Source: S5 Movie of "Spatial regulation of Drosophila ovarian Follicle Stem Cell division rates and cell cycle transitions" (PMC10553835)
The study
The authors measure how often FSCs divide at different anterior-posterior positions in the adult fly germarium, using cell-cycle reporters, dilution of a stable histone label and live imaging. FSCs lie in three rings: layer 1 is most posterior, next to the follicle cells; layer 3 is most anterior, next to the escort cells.

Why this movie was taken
Varied label intensities make single cells easier to follow. A living germarium, dissected and embedded in Matrigel, is imaged by confocal microscopy. UAS-H2B-RFP (red) was switched on at 29C, then off by moving flies to 18C for 16 days; dividing cells dilute it. ubi-GFP (green) marks all somatic nuclei, so cells with both look yellow to orange. The grey background appears to be transmitted light (not stated). Starting layers were assigned from relative RFP strength: purple arrow, layer 3 FSC; red, layer 2; cyan, layer 1. Anterior is presumably left. Single panel, no altered signalling; one frame every 5 min 20 s, clock in min:sec, 00:00 to 53:20. No scale given.

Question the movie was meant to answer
Do the positions of the marked cells relative to one another change over time, and if so how?

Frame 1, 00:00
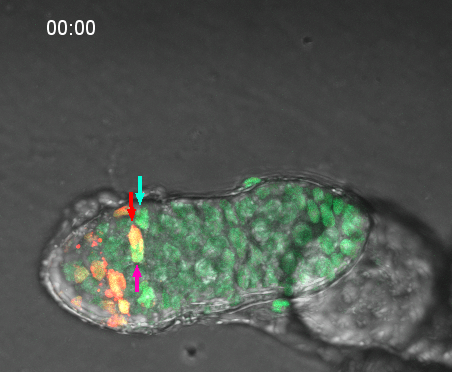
The germarium is the egg-chamber assembly line of the fly ovary. Anteriorly, escort cells wrap developing germline cysts and pass them posteriorly. Near mid-germarium, cysts meet the FSCs, whose posterior daughters become follicle cells that enclose each cyst before it buds off. In earlier work, FSCs exchanged positions within and between rings, and could become escort cells anteriorly or follicle cells posteriorly. The movie tests whether neighbouring FSCs rearrange within about an hour.

H2B-RFP serves as a division record: after 16 days of chase, rarely dividing cells keep it and frequently dividing cells dilute it. Accordingly, RFP-rich nuclei cluster in the anterior escort cell territory, while follicle cells around the posterior, rounding chamber show essentially only GFP, so the tissue has a steep history of division along its axis.

At the boundary, two FSC nuclei abut end to end across the germarium, and the RFP-poor layer 1 cell lies just posterior, near the wall. Of the abutting pair, the nucleus at the layer 2 arrow looks richer in RFP than the one at the layer 3 arrow, the reverse of what slower anterior division predicts; overlap in this optical view could contribute. No condensed mitotic figure is evident among the three, and one frame cannot show movement.

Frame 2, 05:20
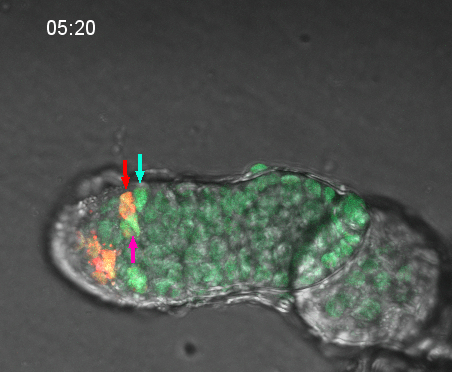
Between the first two time points, the layer 2 FSC shifts relative to both neighbours. Its nucleus, first deeper than the layer 1 nucleus, now lies beside it near the wall and just anterior. It also lies about half a nuclear width anterior to the layer 3 nucleus, with which it was level, although the two still touch. If real, this is a short slide across and along the germarium that puts the cell named layer 2 ahead of the one named layer 3. FSCs contacting neighbours could probably make such moves by remodelling adhesions and extending processes, but neither is labelled here.

A slight roll or focus change could mimic part of the shift: several RFP-rich escort cell nuclei drop out while nuclei in the posterior chamber appear, too abruptly for migration or dilution. The layer 3 nucleus now looks tapered, with a weakly RFP-positive nucleus against its anterior side, so overlapping nuclei remain a plausible source of the unexpected RFP ranking. None of the three shows a mitotic figure, so division does not explain the rearrangement.

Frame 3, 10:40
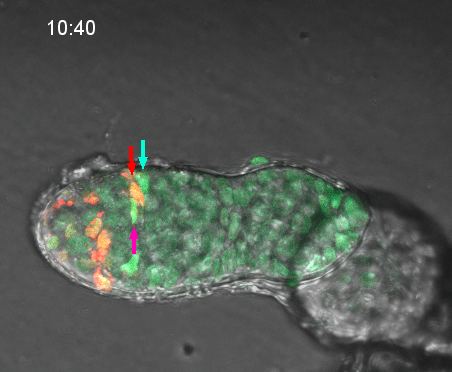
The three FSCs keep their neighbours, but the layer 2 nucleus now lies deeper again, its inner end slanting posteriorly past the layer 1 nucleus. Its centre is level with or slightly posterior to that of layer 3, so both parts of the earlier shift, toward the wall and ahead of layer 3, have reversed and should not be read as sustained sliding. The optical plane has clearly changed: additional RFP-retaining escort cell nuclei and a column of follicle cells at the constriction between cysts appear too abruptly for migration.

The layer 3 nucleus now looks like a narrow sliver across the germarium, and an RFP-poor nucleus near the opposite side tapers inward. FSCs are probably squeezed between germline cysts here, though a new section through the same nuclei could also look thinner. The weakly RFP-positive neighbour beside layer 3 is gone from view, yet layer 3 still looks RFP-poorer than layer 2, weakening overlap as the explanation for that ranking. An RFP-rich patch by the wall near the layer 2 arrow matches one that lay apart from layer 2 at 00:00, so it is probably a separate nucleus. None of the three shows a mitotic figure.

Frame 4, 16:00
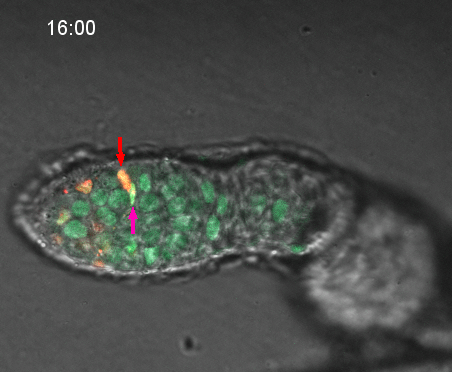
The layer 2 FSC again lies anterior to the layer 3 FSC, as at 05:20 and opposite to their layer names; I call this the swapped order. At 10:40 layer 2's inner end slanted posteriorly past the outer end of the layer 3 nucleus; now its outer end points anteriorly toward the wall, and its inner end meets the layer 3 nucleus from the anterior side. The two still touch, so this looks like pivoting or sliding past a neighbour, a local exchange that FSCs could make by remodelling contacts. The offset is only about half a nuclear width, and an equal one reversed within a single interval earlier.

The focal plane has changed strongly, so a different section through tilted nuclei could account for part of this. The layer 1 FSC is no longer marked and cannot be identified confidently; that probably reflects focus, not departure. The large, round GFP-positive nuclei flanking the thin pair are probably germline, fitting FSCs squeezed between cysts; in the companion movies of the same labels, the large nuclei of germline cysts carry ubi-GFP too. Layer 2 remains RFP-richer than layer 3, and neither nucleus shows mitosis.

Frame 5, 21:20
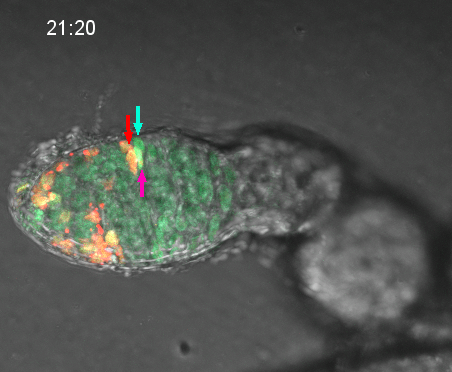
The exchange between the layer 2 and layer 3 FSCs has gone further. Having met almost end to end, they now lie side by side, with layer 2 anterior and layer 3 posterior. Both contribute: the layer 2 nucleus reaches deeper while the layer 3 nucleus draws nearer the wall by at least as much, bringing the two to similar depth. Because this order persists in a different optical view, a real rearrangement is now more likely than a one-frame sectioning effect, though tilted nuclei could still exaggerate it. The cells are probably sliding past each other by remodelling contacts, which are unlabelled here.

The layer 1 FSC is identifiable again, by the wall and touching the outer end of layer 3, supporting loss of focus rather than departure at 16:00. Layer 3 thus now shares layer 1's approximate axial position, without evidence that it has become a layer 1 or follicle cell. The RFP-rich patch by the wall just anterior to layer 2 is back in view, now touching it, and is probably the separate nucleus seen earlier. Many RFP-retaining escort cell nuclei also reappear, too suddenly for migration. No mitotic figure is evident in the three FSCs.

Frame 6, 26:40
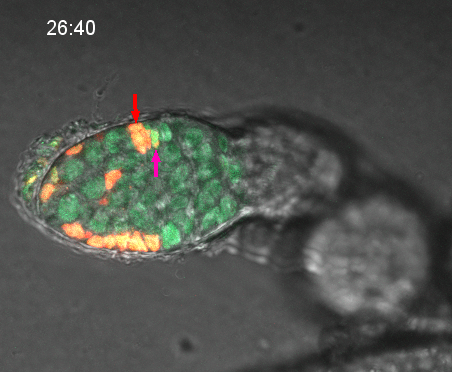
The swapped order of the layer 2 and layer 3 FSCs holds for a third consecutive time point: layer 2 remains anterior and layer 3 directly posterior, still touching. Persistence through another change of focal plane strengthens the case for a real exchange. Layer 3 lies slightly farther posterior relative to layer 2's centre, but layer 2 now appears as a much broader, RFP-richer mass. Nuclei cannot regain a diluted histone label this quickly with expression off, so the plane probably includes more of that nucleus, or a second RFP-rich nucleus, possibly the patch previously seen by the wall.

The layer 1 FSC is again unmarked. An RFP-poor sliver near the wall and a rounder RFP-poor nucleus posterior to layer 3 are both candidates, so whether layer 3 has passed it is unclear.

Along the opposite wall, a file of RFP-rich nuclei, probably escort cells and perhaps anterior FSCs, stops abruptly at an RFP-poor nucleus near layer 3's axial level, suggesting the division-rate boundary lies there. None of the identifiable FSCs shows a mitotic figure.

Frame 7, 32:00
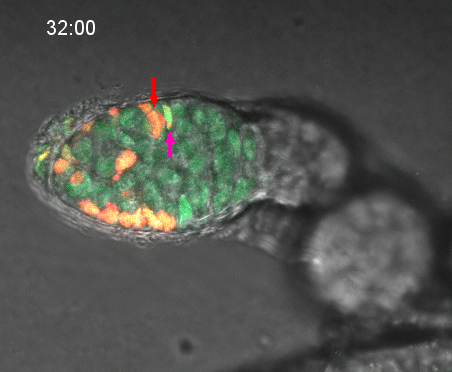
The layer 2 and layer 3 FSCs keep their swapped order for a fourth time point, with layer 2 anterior, but their nuclei no longer clearly touch: a thin unlabelled gap separates most of their facing sides. The cells may still be in contact, because only nuclei are marked. The layer 3 nucleus has become a long, thin crescent reaching closer to the wall, consistent with a cell sliding outward between neighbours, though a different section through it could look similar.

The broad mass at 26:40 now resolves into an oval layer 2 nucleus and a smaller RFP-rich patch by the wall, so it probably included a second nucleus rather than one enlarged layer 2 nucleus. The layer 1 FSC remains unmarked, so its order relative to layer 3 is still open.

Along the opposite wall, the RFP-poor nucleus behind the RFP-rich file now tapers inward and stands apart from it. That cell may be reaching between cysts, but focus has also changed. Neither marked FSC shows a mitotic figure.

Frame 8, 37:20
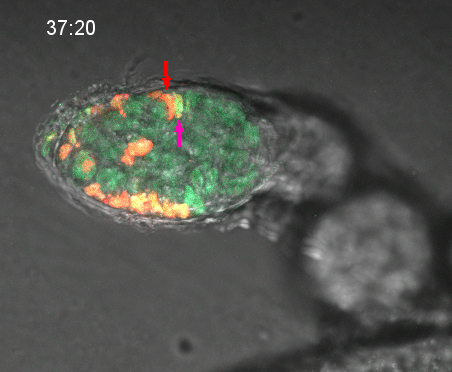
The layer 2 and layer 3 FSCs are pressed together again, and their swapped order holds for a fifth time point. The gap between their nuclei has closed. The layer 2 nucleus has gone from a deep oval to a narrow crescent that reaches the wall and curves along the anterior face of layer 3, whose nucleus looks broader. Layer 3 keeps roughly its distance from the RFP-rich patch by the wall, so most of the closing comes from layer 2. That cell is probably being squeezed between its neighbour and a cyst, although a new section could also thin it. The pair now lies nearly parallel, with no sign of returning to the starting end-to-end arrangement.

A faint RFP-poor nucleus lies just posterior to layer 3, but layer 1 is still unmarked, so its order stays open. Along the opposite wall, the RFP-poor cell again abuts the RFP-rich file, its inner tip leaning anteriorly, so their separation at 32:00 was not lasting. Neither marked FSC shows a mitotic figure.

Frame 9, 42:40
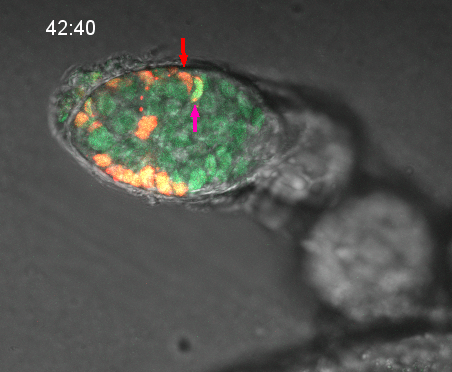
The layer 2 and layer 3 FSCs keep their swapped order for a sixth time point, but they slide across the germarium relative to each other. At 37:20 their inner ends were nearly level; now layer 2 is a shorter wedge near the wall, while layer 3 curves around its posterior face and reaches deeper between cysts. A small RFP-rich spot at layer 3's inner tip appears in both views, supporting its identity. A narrow gap has reopened along part of the pair, so nuclear contact comes and goes without the order reverting. Focus has changed again and could shorten layer 2.

The RFP-rich patch by the wall is now separate from layer 2, further evidence that it belongs to another cell. RFP puncta line up between an escort cell nucleus at the wall and the RFP-rich nuclei deeper inside, perhaps along an escort cell process between cysts. The sharp RFP boundary on the opposite wall persists. Layer 1 remains unmarked, and neither marked FSC shows a mitotic figure.

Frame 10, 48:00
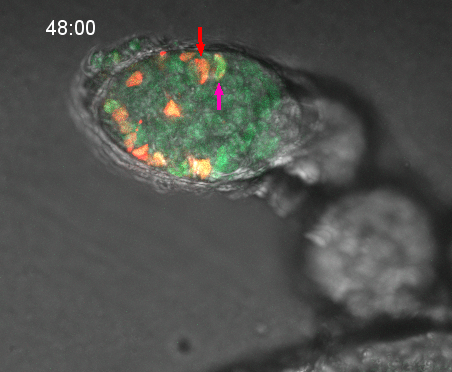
The layer 2 and layer 3 FSCs keep their swapped order for a seventh time point, but the sliding seen at 42:40 has reversed. Layer 2 again reaches deep between cysts, layer 3 sits closer to the wall, and their inner ends are nearly level. Their nuclei stand farther apart, with faint RFP signal between them that could be the edge of another nucleus. The pair thus shifts back and forth in depth, whereas its spacing along the germarium has grown at each of the last two time points, to about twice that at 37:20; changing focus and tilt could cause some of this.

The whole germarium keeps swinging sideways and toward the older egg chamber, which barely moves. The swing has run in one direction since the start, by more than a germarium's width in all, so it looks like slow settling or bending of the ovariole in the gel rather than single muscle-sheath contractions, which in isolated ovarioles recur about three times a minute (PMC1526757). A dimmer nucleus now overlaps layer 2's anterior side.

Along the opposite wall, an RFP-poor nucleus appears anterior to the last RFP-rich one, so the boundary is not a clean line: neighbours can differ in division history. Layer 1 remains unmarked, and neither marked FSC shows a mitotic figure.

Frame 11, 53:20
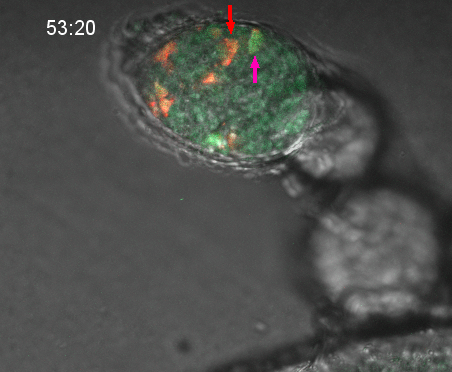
The layer 2 and layer 3 FSCs end the movie with layer 2 still anterior, for an eighth consecutive time point, and at their widest spacing: unlabelled space now separates their nuclei. Layer 3 lies posterior and closer to the wall; layer 2 reaches deep, its inner tip slanting anteriorly toward an RFP-rich nucleus, probably an escort cell. This order appeared briefly at 05:20, was lost at 10:40 and has held since 16:00, about 37 minutes, so neighbouring FSCs appear to rearrange within an hour without dividing. Layer 1 remains unmarked, so whether layer 3 has passed it is unknown.

Layer 3 now looks almost RFP-free, probably a focus effect, since its GFP has dimmed too and dilution requires division. The RFP-poorer cell ends posterior, matching the usual gradient; perhaps it had divided more in a posterior position earlier, as FSCs can move both ways.

The germarium has moved again toward the older chamber, and the part in view looks shorter at nearly unchanged width, which suits tilt out of the plane better than contraction; ovariole muscles are circular, with none along the long axis (PMC1526757). Tilt could exaggerate spacing, but would not readily explain a lasting swap.

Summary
In the germarium, FSCs sit between anterior escort cells, which tend developing germline cysts, and posterior follicle cells, which enclose them. After 16 days of chase, H2B-RFP remains mainly in anterior nuclei and is largely absent posteriorly, recording a steep rise in past division. At 00:00 the layer 2 and layer 3 FSCs met end to end at almost the same axial level, with layer 1 slightly posterior, so "swap" describes their assigned layers better than their starting positions. Layer 2 was anterior at 05:20 and level or slightly posterior at 10:40; from 16:00 it stayed anterior, and by 21:20 the two lay side by side. Layer 3 meanwhile drew from deep in the section to near the wall by 32:00. The layer 2-first order lasted to 53:20, and axial spacing grew overall, from roughly a twentieth of the germarium's width at 16:00 to about a seventh at the end, with a dip at 32:00 to 37:20. The cells probably slid past one another by remodelling contacts between cysts, though membranes and adhesions were unlabelled. No marked FSC showed a mitotic figure. Focus changed throughout, and the germarium swung sideways by more than its own width and appeared to tilt.

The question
The movie answers partly. The layer 2 and layer 3 FSCs do change relative position: level at 00:00, reversible shifts until 10:40, then a stable order with layer 2 anterior. Persistence across eight time points and several focal planes favours real rearrangement, but tilt and sectioning make its distance and speed uncertain. Layer 3 also shifts relative to layer 1, starting slightly anterior and sharing its approximate axial level at 21:20; layer 1 then goes unmarked, so whether layer 3 passed it is unknown. Earlier work reports both exchange between layers and extensive radial movement of FSCs (PMC7695452). One pair cannot show how common such movement is, nor whether either cell changed fate; in the companion S3 movie, a layer 1 and a layer 2 FSC took more than three hours to exchange order.

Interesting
1. The layer 2 FSC is consistently RFP-richer than layer 3, opposite to the expected ranking. FSCs may mix positions faster than label records them, initial expression may have varied, or the two assignments may be interchanged, in which case the final arrangement is the usual one. The mismatch is clear, its cause uncertain. Measuring whole-nucleus RFP normalised to GFP in 3D, with lineage tracing, could test this.

2. FSC nuclei become slivers, wedges and crescents. Cysts may squeeze FSCs and help move them; confidence is low because new sections also alter outlines. The germarium's slow swing in one direction looks more like settling or bending in the gel than brief sheath contractions, though the interval is too long to see those (PMC1526757). Rapid 3D imaging with membrane and muscle labels, with contraction blocked, would help.

3. RFP puncta lie outside nuclei in escort cell territory, notably at 00:00 and 42:40, and similar puncta line up between RFP-rich nuclei in the S3 movie. They could be engulfed remnants of dying cells, stable aggregates or autofluorescence. Their presence is fairly clear, their identity speculative. Lysosome and cell-death markers, plus controls without RFP, could distinguish these.

